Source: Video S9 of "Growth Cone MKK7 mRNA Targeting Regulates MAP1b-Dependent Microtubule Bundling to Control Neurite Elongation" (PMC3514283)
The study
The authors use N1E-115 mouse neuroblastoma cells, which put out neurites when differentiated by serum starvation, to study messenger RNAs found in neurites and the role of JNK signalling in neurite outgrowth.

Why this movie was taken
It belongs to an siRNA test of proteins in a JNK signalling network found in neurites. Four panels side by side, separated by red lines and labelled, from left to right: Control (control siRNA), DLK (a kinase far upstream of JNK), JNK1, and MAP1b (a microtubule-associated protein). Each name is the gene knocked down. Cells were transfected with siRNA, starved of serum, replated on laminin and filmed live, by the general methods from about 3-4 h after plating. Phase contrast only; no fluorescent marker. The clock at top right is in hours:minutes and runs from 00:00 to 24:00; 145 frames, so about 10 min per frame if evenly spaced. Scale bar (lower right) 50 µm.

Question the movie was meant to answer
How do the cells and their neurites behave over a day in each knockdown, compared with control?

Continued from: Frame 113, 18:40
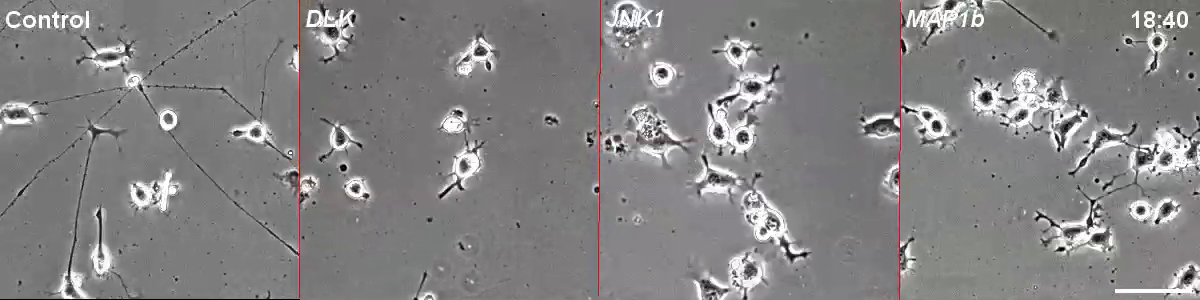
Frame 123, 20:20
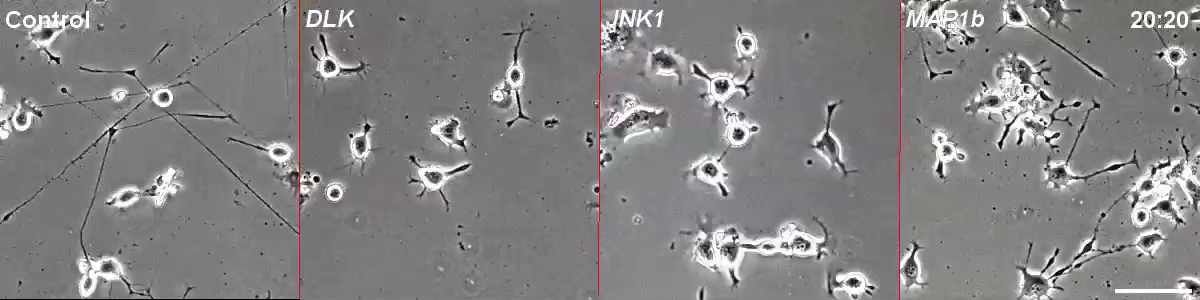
One control growth cone now splits and its daughter branch outgrows the neurites it meets. The fan at the end of the 80 µm shaft becomes a fork by 19:00–19:10. One arm crosses the long neurites and lengthens to roughly 80 µm by 20:20 while the parent shaft holds, as expected if microtubules follow actin-driven tip advance. A round control cell moves onto the same junction by 19:30 and stays there, probably through adhesion.

A MAP1b-knockdown process entering from above advances its swollen tip by roughly 45 µm and now spans about 65 µm from its soma. Other cells there bear processes of 40–45 µm, so my last contrast with control weakens for this knockdown.

A spread JNK1-knockdown cell branches and holds a process of about 50 µm until 19:50, then loses most of it within ten minutes. The merged group is pulled into two clumps by 20:20, joined by a beaded bridge, again showing traction across contacts. One DLK-knockdown cell repeatedly reorients before forming opposed arms, about 60 µm tip to tip.

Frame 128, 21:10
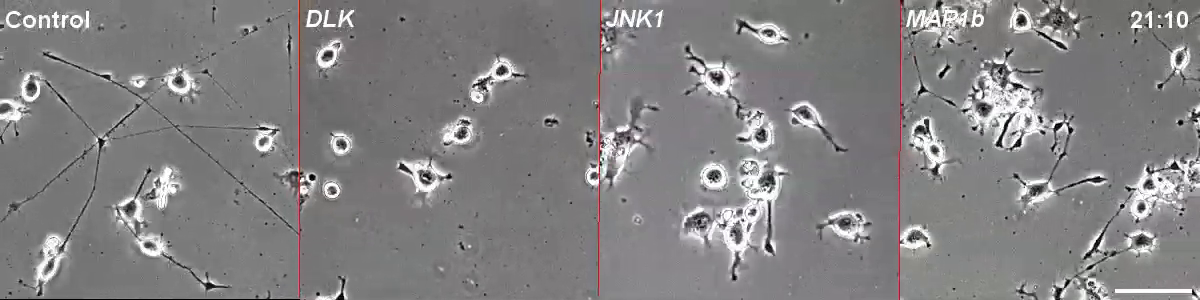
Control neurites are being gathered into a tensioned hub while one growth cone keeps extending. The branch crossing the long neurites grows from roughly 80 to 115 µm and by 21:10 reaches a round cell; its tip advances about 25 µm as its junction shifts back, so tip growth and pulling both contribute. The bent diagonal neurite starts to open its kink by 21:00, as the round cell at the bend spreads, and is straight by 21:10 once that cell has moved off it, releasing stored tension. Below, a cell leaves its partner and by 20:40 bears a process of about 45 µm, which persists.

In the JNK1 knockdown, one clump's main cell drops its sideward arm and climbs about 35 µm, carrying its companions and drawing out a process below to nearly 40 µm. The tip holds until 21:00, then slips toward the soma, so its anchorage again weakens.

The DLK-knockdown cell loses its opposed arms by 20:40, and another's new arm lasts about ten minutes. The 65 µm MAP1b-knockdown process shortens abruptly by 21:00, but another of about 40 µm persists.

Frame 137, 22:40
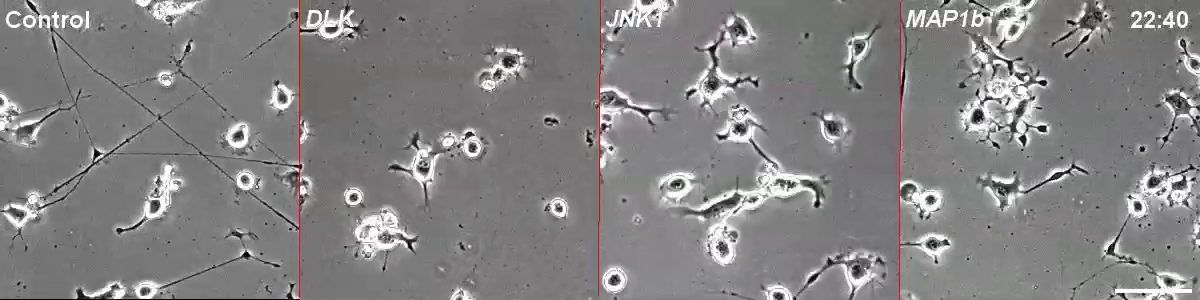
Control neurites now combine outward growth with side-by-side alignment. The branch that met a round cell continues past it and out of view by about 22:00–22:10, leaving at least 120 µm visible, so that contact was not its endpoint. The 80 µm shaft swings alongside the diagonal neurite as its cell shifts, probably through mutual adhesion. Below, the roughly 45 µm process lengthens to 65–70 µm with a forked end as its soma moves away, so towing contributes.

In the JNK1 knockdown, the slipping process swings sideways and shortens by 21:40, fans out and re-extends by 22:20, then curves: weak grip did not mean total collapse. A small round companion stays tethered between neighbours while the group pulls into a line, and an upper cell joins it, then backs off, drawing out a straight process of about 20–25 µm.

A DLK-knockdown process of nearly 30 µm is lost within ten minutes. A MAP1b-knockdown process briefly links to the cluster's branches, then survives their separation at about 45 µm.

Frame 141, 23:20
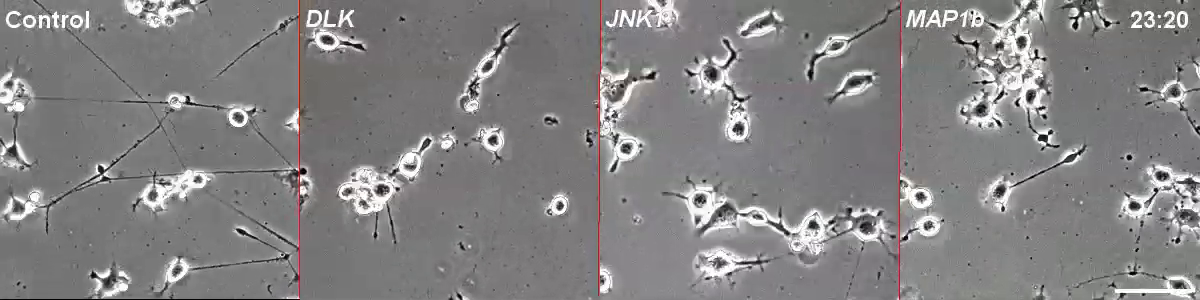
Anchorage now fails on opposite sides of the balance. In control, the neurite running steeply into the dark, triangular junction lets go of its far end after 23:00: of roughly 100 µm, about half remains with a swollen tip at 23:10 and only a stub at 23:20, so even control neurites can recoil fast. Loss is selective, because the diagonal neurite persists and another pulls straight from the left-hand cells to the round cell. The lower process reaches about 75 µm as its soma follows, so its tip outpaces the cell; this now looks like growth cone advance more than towing.

The JNK1-knockdown upper process, freed by 22:50, retracts within 20 minutes. The clumped cell travels about 30 µm, stretching its spindle-shaped companion's link, swings its thick arm upright, then withdraws it as it joins another cell. That cell, newly arrived from below, trails a thin, straight neurite of about 100 µm by 23:10, so long neurites are possible at this knockdown level.

A DLK-knockdown cell polarises into an elongated form, and its neighbour joins the cluster, which puts out two thin processes. The MAP1b-knockdown process persists, at roughly 50–60 µm.

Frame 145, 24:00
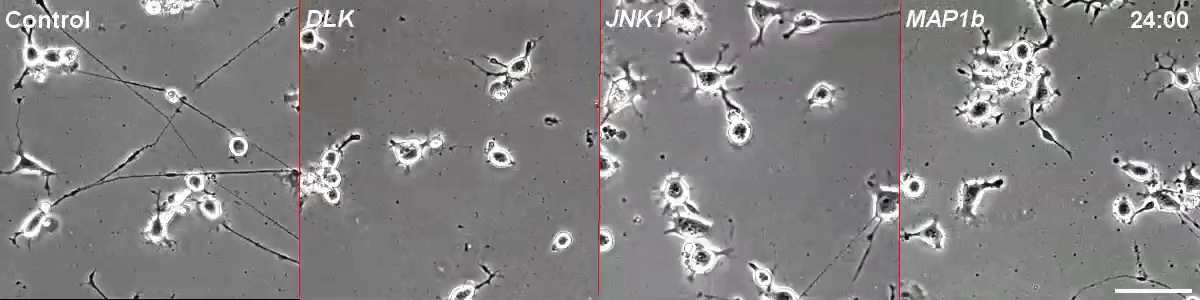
The final contrast is in which processes stay held. Most long control neurites persist as a tensioned network, although the last stub is gone by 23:30. The control cell with the 75 µm process climbs roughly 45 µm to join its neighbours while the shaft pivots toward its far end, so soma traction now matters more than tip growth.

JNK1-knockdown cells show traction breaking a contact. The clump moves away, the chain straightens by 23:40, and by 23:50 the link has parted, leaving a blunt-ended spindle cell and a recoiled partner that joins two neighbours. Yet two others keep long neurites: one process is at least 50 µm, and the newly arrived cell's thin shaft runs at least 80 µm to the edge of view.

DLK-knockdown cells lose the cluster's thin processes by 23:30, while the elongated cell rounds up and re-sprouts. The persistent MAP1b-knockdown process collapses within 20 minutes as the cluster extends a new one to about 40 µm.

In these fields, initiation continues throughout. Weaker neurite maintenance after knockdown is plausible, most clearly in the DLK field, which ends with short arms only, but these few cells cannot prove it.

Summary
N1E-115 cells build neurites through a contest between growth cone adhesion and advance, microtubule support, and contractile soma traction. All four populations already bore processes at 00:00, and all kept sprouting, polarising, crawling and retracting for 24 h. Control neurites lengthened by tip growth and by towing, reaching about 185 µm by 08:10. They then met, straightened, sprang apart (10:40–10:50) and gradually formed a tensioned network (18:40–24:00), although some collapsed within 20 minutes.

The DLK-knockdown cell held a neurite of roughly 120 µm until 09:50, lost it by 10:00, rounded up and broke into fragments after 12:20. Its neighbours made mostly short, brief arms, but a neurite entering from below grew until about 14:50, with 70 µm in view, and vanished by 16:00. JNK1-knockdown cells migrated in shifting groups and towed out processes that usually failed within an hour or two, although a process of about 100 µm survived, later thin and beaded, until about 12:30, and another of about 100 µm appeared by 23:10. MAP1b-knockdown cells formed clusters with many branches and kept a beaded neurite of roughly 110 µm from about 10:20 to 16:40. Microtubule and adhesion changes are inferred, because neither was labelled.

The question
The movie answers this partly. Control cells retract many processes but retain a subset of long neurites, and these cross much of the field at 14:50, 18:40 and 24:00. The clearest contrast is with DLK knockdown: straight shafts longer than 40 µm averaged about 1.3 per frame in control during the first four hours and roughly 2 in the last twelve, but fell from 0.5 to none in the DLK field. Faint or crowded processes in the JNK1 and MAP1b fields make such a count unreliable there. Knockdown cells still initiate, extend and move, yet long processes often fail: compare DLK at 09:50 with 10:00, the JNK1 process of about 55 µm lost by 18:30, and the MAP1b beaded neurite lost by 17:00. This fits weaker maintenance more than blocked initiation.

Exceptions limit the claim. The first DLK loss came from a cell that later died, JNK1-knockdown neurites of at least 50 and 80 µm remain at 24:00, and the MAP1b beaded neurite lasted over six hours. One small field per condition, neurites entering from outside, unequal density and unmeasured knockdown prevent firm conclusions or ranking of the three genes.

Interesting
1. Control neurites stick together, kink and spring straight on release (10:40–10:50, 20:50–21:10). Mutual adhesion and stored tension could stabilise the network. I am confident of the mechanical coupling, less so of the stabilisation. Laser-cutting single neurites and measuring recoil and neighbour survival, with sparse plating as a comparison, would test it.

2. Somata in all four populations lengthen processes by walking away from held tips (JNK1 13:40–14:10; control, DLK and MAP1b 15:40–16:20), so outgrowth may partly reflect migration. Towing itself is clear; its share is unknown. Tracking soma and tip separately, with traction force microscopy, blebbistatin and varied laminin density, would measure it.

3. Long processes can vanish within 10–20 minutes (MAP1b 01:00–01:10; DLK 09:50–10:00; control 23:00–23:20), some after hours of stability. Adhesion failure, microtubule loss, severing or, as the DLK cell's later fragmentation suggests, the onset of cell death could each begin this, and I cannot choose between them. Faster imaging of labelled microtubules and paxillin with a death marker would show which fails first, and many cells with rescue constructs would show whether knockdown raises the collapse rate.

